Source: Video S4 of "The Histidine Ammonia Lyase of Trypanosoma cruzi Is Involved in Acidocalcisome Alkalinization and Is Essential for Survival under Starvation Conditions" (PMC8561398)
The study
The authors work on histidine ammonia lyase (HAL), an enzyme that splits histidine into urocanate and ammonia, in epimastigotes of T. cruzi, the agent of Chagas disease. They ask where HAL is in the cell, whether it affects the pH of acidic organelles called acidocalcisomes, and how it interacts with polyphosphate.

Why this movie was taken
It is one of a set of live recordings in which compounds are added to parasites carrying a pH reporter. Epimastigotes express HAL fused to DsRed (red, insensitive to pH) and pHluorin (green, quenched at about pH 5.6 and below), shown over the transmitted-light (DIC) image. Cells sit on polylysine-coated dishes. Per the caption, NH4Cl is added at 30 s and L-histidine at 1 min 30 s (methods: final 23 mM and 16 mM; histidine stock at about pH 9); the main text mentions only a histidine pulse without prior propionic acid. Recorded for about 5 min, played at 6 frames per second; no clock is printed. Scale bar 15 µm.

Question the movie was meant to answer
How, if at all, do the reporter's fluorescence and the parasites' appearance change during the recording, and when relative to the additions?

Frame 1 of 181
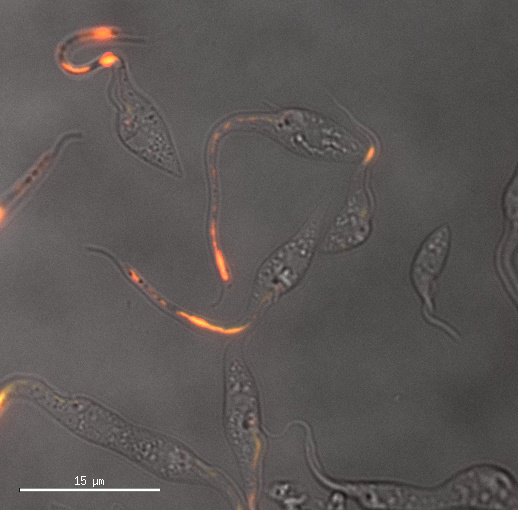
These are *Trypanosoma cruzi* epimastigotes, the insect-stage form: spindle-shaped cells driven by a flagellum that runs along one end of the body. Their acidocalcisomes store polyphosphate and calcium, and proton pumps keep them acidic. HAL splits histidine into urocanate and ammonia, and ammonia takes up protons. Histidine breakdown at or inside these organelles could therefore raise their pH, as could NH4Cl, which supplies permeant ammonia directly. DsRed marks where the HAL fusion sits; pHluorin should brighten wherever its surroundings rise above about pH 5.6. The histidine stock is itself alkaline, so a response to it would not by itself prove HAL activity.

Before either addition, the fusion is concentrated in streaks and spots along the slender, apparently flagellar ends, while the granular cell bodies carry little. DsRed dominates many of these deposits, which fits quenched pHluorin, but some streaks already carry appreciable pHluorin signal, so not all of the fusion appears to be in strongly acidic surroundings. Large elongated deposits could be clustered organelles or aggregated fusion protein; this frame cannot separate them. Expression varies, and some parasites show almost none. Most cells have smooth outlines and intact flagella, the baseline for judging later swelling or rounding.

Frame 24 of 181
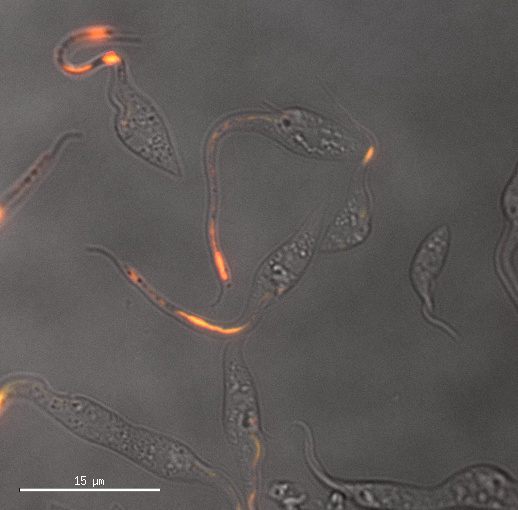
The parasites show no pH response yet, probably because nothing has reached them. Even spacing over 5 min would put this frame near 38 s, just after the stated NH4Cl addition. However, two companion recordings hold 301 frames for the same stated length, and one-second steps would put it near 24 s, before the addition. The quiet baseline therefore cannot count as a failed response to ammonia. The HAL fusion stays in the same streaks and spots and DsRed still dominates most of them. In the main streaks DsRed has faded by about a tenth since the start and pHluorin by slightly more, as expected from bleaching and opposite to the pHluorin gain that alkalinisation would give.

The cell bodies keep their spindle shape and granular contents, with no swelling or rounding. The thin flagellar tip looped against a neighbouring cell fades out and returns several times in this interval. It is still there and probably shifts slightly through the focal plane, so its disappearance in this frame is not a pH effect.

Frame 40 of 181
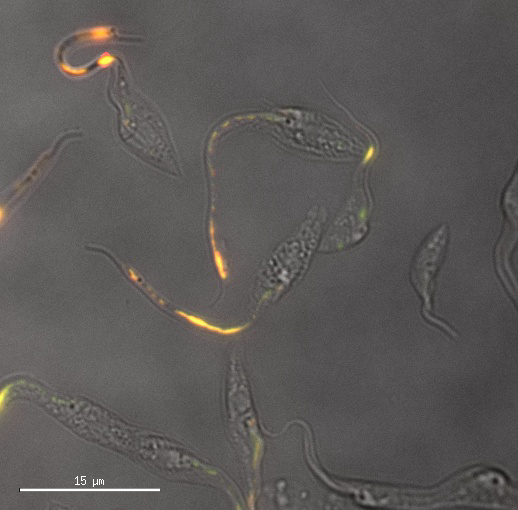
The compartments holding the HAL fusion now lose acidity: pHluorin is flat through frame 33, then climbs without a break from frame 34 to 40. It reaches about 1.7 to 3.4 times its starting level, depending on the deposit, while DsRed stays within about a tenth of where it was. Steady DsRed argues that focus or fusion movement is not producing the gain. It shows in flagellar-end streaks, at the bright deposit between two cells, and as faint new signal in cells that had seemed unlabelled. The simplest explanation is permeant ammonia taking up protons, which would not need HAL activity. Different starting pH or buffering could explain the uneven gain.

From about frames 33–36 several cell bodies narrow and gain lengthwise ridges, suggesting water loss as the added solution arrives. In a companion recording, propionic acid causes similar narrowing while pHluorin falls, so the narrowing is not specific to ammonia. If frames are one second apart, this arrival near 33 s matches the stated NH4Cl addition; even spacing over 5 min gives about 53 s. Either way it precedes the stated histidine addition.

By frame 40 the narrowing is already reversing: a central streaked cell and the lower-left cell lose their ridges and coarsen inside.

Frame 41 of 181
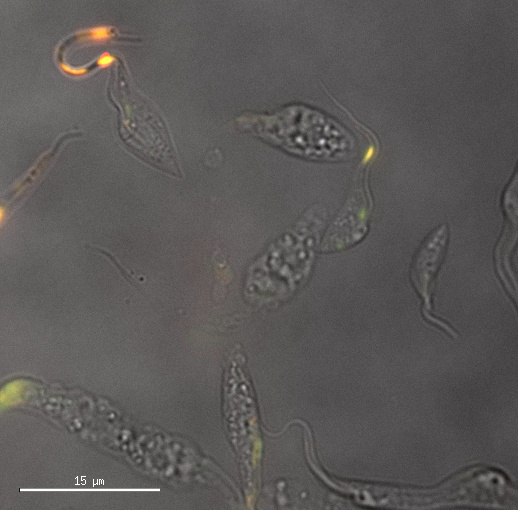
Two streaked parasites abruptly lose their slender HAL-bearing ends within one recorded step, while their bodies swell and fill with coarse, refractile vesicles. DsRed and pHluorin disappear together, so this is loss or dispersal of the fusion, not re-acidification. A flagellar tip stays in place without its cell, and faint DsRed haze remains nearby, suggesting that the thin ends ruptured and spilled their contents. In a third cell, the streak becomes a broad, diffuse patch in a swollen end, consistent with fusion escaping its compartments.

The swelling completes the reversal that began one frame earlier and probably reflects water entry, perhaps driven by trapped ammonium or a failing membrane. The intact neighbours continue their gradual pHluorin rise with no jump between these frames. This argues against both a hidden recording gap and a general focus shift, so the rupture itself was fast. It comes about eight frames after narrowing began. One-second steps would place it near 41 s and even spacing over 5 min near 67 s. Both lie between the stated additions, which favours the first solution as trigger, although no addition is marked.

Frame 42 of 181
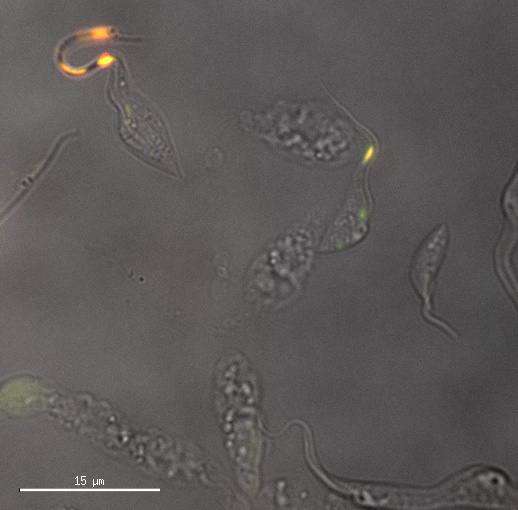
The lysis is spreading from cell to cell, and the parasites that swelled first now seem to be losing their membrane barrier. In the two central swollen cells the crisp outline fades and the vesicles lose contrast, as expected if cytoplasm leaks out and mixes with the medium. The spindle cell below them, still narrow one frame ago, now swells, and its HAL-bearing streaks fade to a faint trace. At the left edge, another parasite loses its bright deposit and most of its slender end, leaving little more than the flagellum.

In the lower-left cell, the fusion spreads into a rounder, dimmer, more even bulb where pHluorin now outweighs DsRed. This fits fusion released from its compartments into less acidic fluid, and supports the earlier reading of escape. The detached flagellar tip and nearby haze also disappear.

The strongly expressing looped cell and the cell with the bright deposit remain intact, so high fusion content alone does not determine lysis. The trigger and exact timing remain unresolved.

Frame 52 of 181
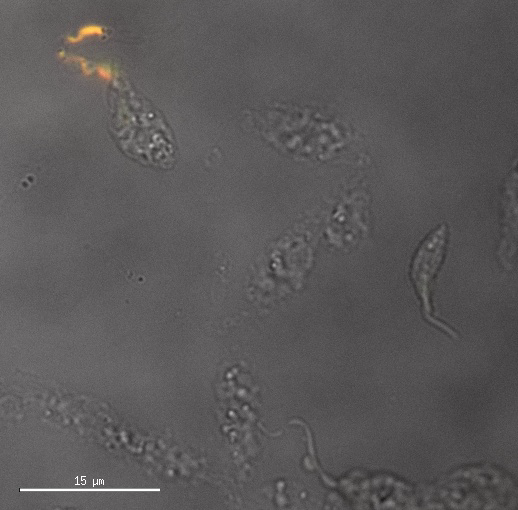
Lysis now reaches the two strongly expressing cells that had been holding out, so their earlier survival was delay, not resistance. The cell with the bright deposit goes first: at frame 45 its body rounds and the compact deposit becomes a diffuse pHluorin patch with little DsRed, and by frame 46 both signals are gone, leaving a granular ghost. Channels captured at slightly different moments of a rapid burst could mimic that brief pHluorin-rich stage.

Until it fails, the looped cell keeps losing acidity around its fusion. Its deposits gain roughly another 30% in pHluorin from frame 41 to 50, while DsRed holds until the cell begins to coarsen at about frames 49–50. The cell then swells, loses its pointed end by frame 52, and its HAL-bearing flagellar end breaks into ragged pieces as pHluorin in the lower deposits falls by about half in one frame. The remaining pieces carry both reporters, suggesting clustered or aggregated fusion that disperses slowly.

Parasites at the lower and right edges also swell without strong fusion, although faint pHluorin has appeared in the lower-edge cell, so lysis does not need strong expression. One small spindle cell stays intact, with a faint pHluorin streak near its flagellar base. This frame falls near 52 s with one-second steps or 85 s with even spacing over 5 min, before histidine in either case.

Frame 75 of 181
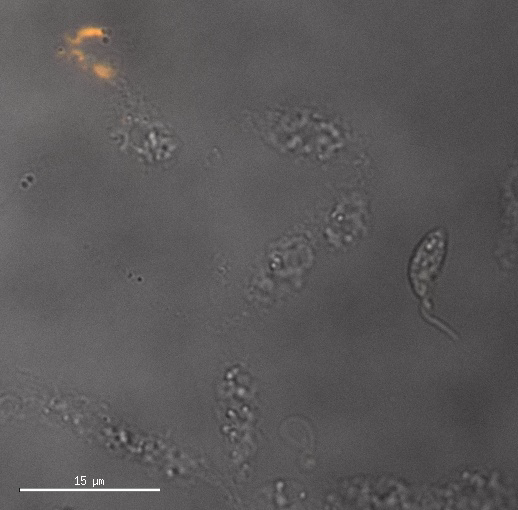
The looped cell, the last with strong HAL fusion, now bursts. By frame 53 the faint DsRed and pHluorin in its body are almost gone, as expected if soluble fusion washes out, and by frame 56 its outline has dissolved into a granular ghost. The flagellar-end deposits stay behind, so this fusion is probably aggregated or bound to insoluble remnants. They lose proportionally more pHluorin than DsRed until about frame 60, then hold a steady ratio to frame 75. Loss of a more mobile, pHluorin-bright fraction, or a shift to the pH of the surrounding medium, could explain this.

Even spacing over 5 min would put the histidine addition near frame 54–55, where neither a pHluorin rise nor an abrupt new disturbance appears; one-second steps would put it later. The deposits sit in a dead cell, so their steady ratio says nothing about HAL activity in living acidocalcisomes.

The lower-edge parasite also becomes a ghost. Its flagellum swells at one side, fades and curls into a loop, probably as its membrane fails. The small spindle cell holds out longest, then slowly widens, coarsens inside and pinches near its flagellum by frame 75, while its faint pHluorin signal spreads and weakens. It is swelling but not yet lysed.

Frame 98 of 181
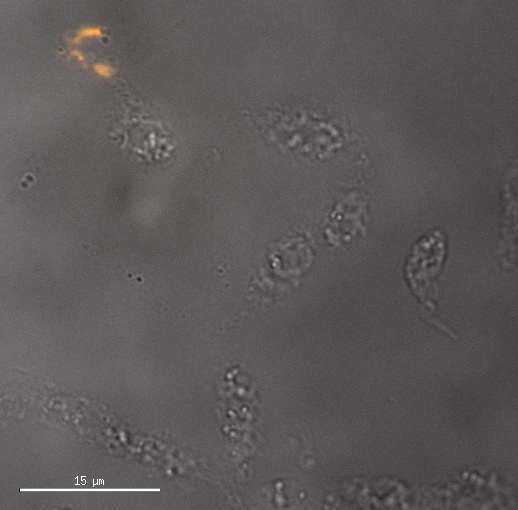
The small spindle cell, the last parasite here with a sharp outline, now appears to lose its membrane barrier, and it does so quickly after its long swelling. Its edge and flagellum stay crisp to frame 80–81. Within two frames the body broadens and its edge weakens, and by frame 90 the flagellum has lost about a third of its contrast, as expected if cytoplasm leaks out and evens the refractive index with the medium. A faint smooth bulge is left beside its flagellar base. It keeps a tapered shape, probably because the microtubule cage known to underlie the trypanosomatid membrane outlasts the membrane itself.

With one-second steps this is about 82 s, before the stated histidine addition; even spacing over 5 min gives about 136 s, after it. The sequence matches its neighbours, so delayed lysis of the same kind is simpler.

From about frame 88, out-of-focus material sweeps across the field. With one-second steps this would coincide with the histidine addition, although the flow itself cannot show what was added. The HAL deposits keep their place, but pHluorin begins a small gain relative to DsRed, about 4–9% by frame 98. Alkaline histidine reaching open deposits could do this without HAL activity, as could the start of DsRed fading. The looped flagellum beside the older ghosts almost disappears.

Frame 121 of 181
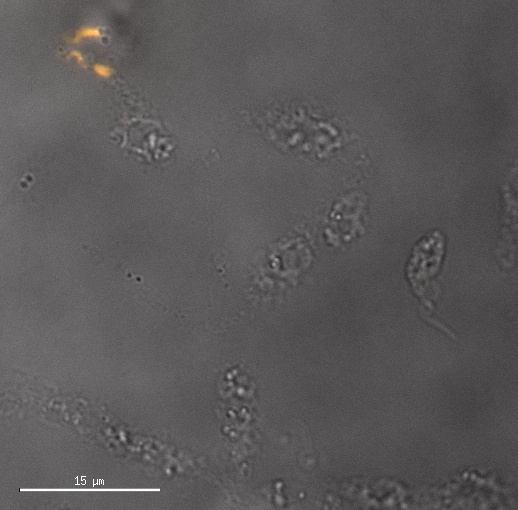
The parasites have reached a standstill, with no visibly intact cell left to respond. The ghosts keep nearly the same granules and vesicles in the same places, with no flagellar beating or renewed swelling. Internal membranes and cytoskeleton probably hold these remnants in place on the polylysine. Only the curled flagellum near the lower-edge cells fades further, fitting slow loss of its remaining contents.

The small tapered cell also stays put. Its edge and flagellum remain clearer than those of the older ghosts, so more of its structure survives, but its flagellum does not regain the contrast it lost.

The HAL deposits keep their shape while pHluorin continues its slow gain relative to DsRed, now about 7–16% above the level at frame 88. In the upper deposit DsRed fades while pHluorin holds; in the lower one pHluorin also rises slightly. Exposure of this fusion to a more alkaline medium and DsRed bleaching both fit. With one-second steps this is about 30 s after the stated histidine addition; even spacing over 5 min gives about 110 s. A drift in a dead cell cannot test whether HAL alkalinises living acidocalcisomes.

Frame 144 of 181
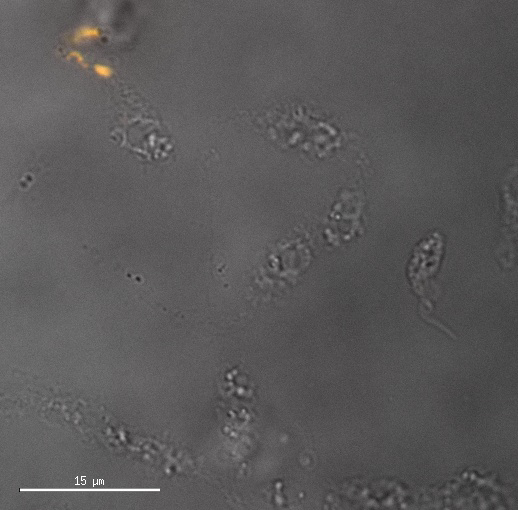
The parasites remain inert: no ghost swells, shrinks or regains movement. Granules and vesicles stay in the same positions within each remnant, so whatever still holds them, probably cytoskeleton and residual membranes, is not visibly breaking down on this timescale. The lower central ghost looks hazier at one end because out-of-focus material drifts over it, not because it is swelling or leaking again.

The small tapered cell keeps its edge, coarse contents and attached flagellum, without beating, and shows no recovery of the contrast it lost when its barrier appeared to fail.

The HAL deposits continue to shift slowly toward pHluorin, about 20% above their ratio at frame 88. The uppermost streak looks broader and softer and the lower deposit sharper, so the focal plane has probably moved slightly. The ratio rises in both, which focus alone would not readily explain, whereas a more alkaline medium or faster fading of DsRed would. This is no delayed cellular response, since no visibly intact reporter-bearing cell remains to give one. One-second steps put this frame about 55 s after the stated histidine addition; even spacing over 5 min gives about 150 s.

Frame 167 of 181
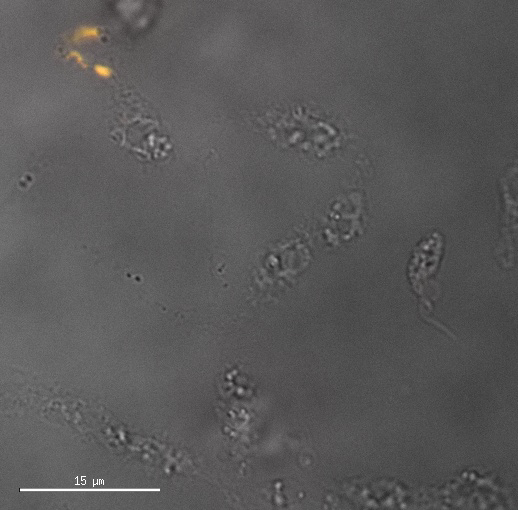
The parasites stay inert, with no new swelling, lysis or movement. Granules and vesicles keep their places within the ghosts, and the lower central ghost regains contrast at its hazy end as most of the out-of-focus material drifts aside, which supports the view that it was not leaking again.

The small tapered cell keeps its edge and a motionless flagellum. The faint, smooth bulge beside its flagellar base persists from the time its outline weakened. It could be a membrane bleb or a swollen flagellar pocket, and its persistence without clear growth fits a remnant of that damage, not a new process.

The HAL deposits keep their shape and place, so this residual fusion is not visibly dissolving. Their pHluorin share creeps up further, to about 25–30% above the ratio at frame 88. In this interval both signals are flat or falling, DsRed faster in the lower deposits, so DsRed fading could account for much of this part of the shift. About 77 s after the stated histidine addition with one-second steps, or 185 s with even spacing over 5 min, the movie still offers no living reporter cell in which histidine-driven alkalinisation could be tested.

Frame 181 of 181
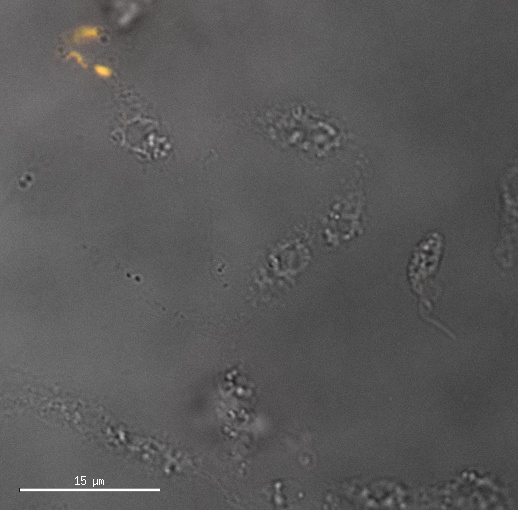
The parasites end the recording as they have been for a minute or more, without renewed swelling, beating or a cellular pH response. The ghosts keep their granules in place, and only loose out-of-focus material still drifts beside the lower central one. The small tapered cell is unchanged, and the faint bulge beside its flagellar base has not grown, so it is not a developing bleb. The remaining HAL deposits are still in place, as expected for insoluble fusion in an open, dead cell. Their pHluorin-to-DsRed ratio is now about 26–33% above its level near frame 88, a slow drift that could reflect alkaline medium, DsRed fading or both.

Overall, pHluorin roughly doubled or tripled in most deposits within about seven frames, then the parasites abruptly swelled, lysed cell by cell and lost most of the fusion. With one-second steps, all of this falls between the two stated additions, fitting ammonia entry and osmotic damage after NH4Cl. With even spacing over 5 min, only the spindle cell's final failure comes after the stated histidine time. The attribution to NH4Cl still rests on the caption, and the main text mentions only histidine. Alkaline histidine or ammonia from HAL therefore cannot be excluded.

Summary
*T. cruzi* epimastigotes keep acidocalcisomes acidic with proton pumps. Ammonia, whether supplied as NH4Cl or made by HAL from histidine, can take up those protons, and pHluorin should then brighten relative to DsRed. Frame timing is uncertain: even spacing over the stated 5 min gives 1.66 s per frame, but two companion recordings hold 301 frames, suggesting one-second steps. One-second steps fit the first visible disturbance here (frame 33) to the stated 30 s addition. At the start, the HAL fusion lay mainly in streaks and spots along slender flagellar ends, mostly DsRed-dominated, with some pHluorin already visible. From frame 33 several bodies narrowed, and from frame 34 to 40 pHluorin rose about 1.7- to 3.4-fold with DsRed nearly steady. Coarsening began at frame 40, and at frame 41 parasites abruptly swelled and lost fusion-bearing ends. Lysis then spread cell by cell, reaching the looped, strongly expressing cell at about frames 50–56; its pHluorin kept rising until it failed. A small, very faintly labelled spindle cell swelled slowly and appeared to lose its membrane barrier at frames 81–83. Afterwards the remnants stayed inert. Only the looped cell's deposits remained clearly fluorescent, and from about frame 90 their ratio drifted slowly toward pHluorin.

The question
The movie answers this partly. It shows a clear, fast pHluorin gain (frames 34–40, continuing in survivors), then swelling, lysis and loss of most fusion (frames 41–56), with the spindle cell failing at 81–83. The early gain fits alkalinisation around the fusion; steady DsRed argues against focus as the cause. Neighbours' smooth signal across frame 41 argues against a hidden recording gap. With one-second steps, everything through the last lysis falls between the stated NH4Cl and histidine additions; with even spacing, all but the spindle cell's failure does. After about frame 90 the residual deposits' pHluorin-to-DsRed ratio rises by about 26–33% in a dead cell, which alkaline histidine or DsRed fading could explain. In companion recordings where propionic acid came first, histidine or NH4Cl raised pHluorin within a few frames while cells stayed intact; in the glutamate–histidine recording a few cells became ghosts late. Ammonia or histidine alone therefore need not lyse cells this quickly. But no addition is marked, companion responses do not always match their captions, and the main text mentions only histidine. NH4Cl, alkaline histidine and HAL-made ammonia cannot be separated here.

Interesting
1. Some HAL fusion outlasts its cell: the looped cell's deposits persist from frame 56 to 181, while most other fusion vanishes. They may be aggregates or fusion bound to insoluble material, possibly polyphosphate. Persistence is clear; its cause is a guess. Test with detergent extraction, FRAP, polyphosphatase treatment and DsRed–pHluorin without HAL.

2. Narrowing and lengthwise ridges precede sudden swelling, suggesting water loss, then water entry through failed volume control. Propionic acid in a companion recording also narrowed cells, but without swelling and lysis. In other work, epimastigotes lacking an intracellular ammonium transporter swell more and recover more slowly under hypo-osmotic stress (PMC5770540), linking ammonium handling to volume control. The sequence is fairly certain in several cells; the mechanism is not. Test by tracking cell volume with a membrane-impermeant dye while matching osmolarity and pH separately, using NaCl, NH4Cl and neutralised histidine.

3. Lysis is staggered, and parasites with barely detectable fusion also lyse. Susceptibility may depend on membrane state, acidocalcisome load or local exposure more than on visible HAL level. I am confident of the staggering but not of its cause, since few cells are seen and some seemingly unlabelled cells gained faint pHluorin. Test under uniform perfusion with wild-type, HAL-deficient and catalytically inactive HAL lines, scoring time to dye entry.

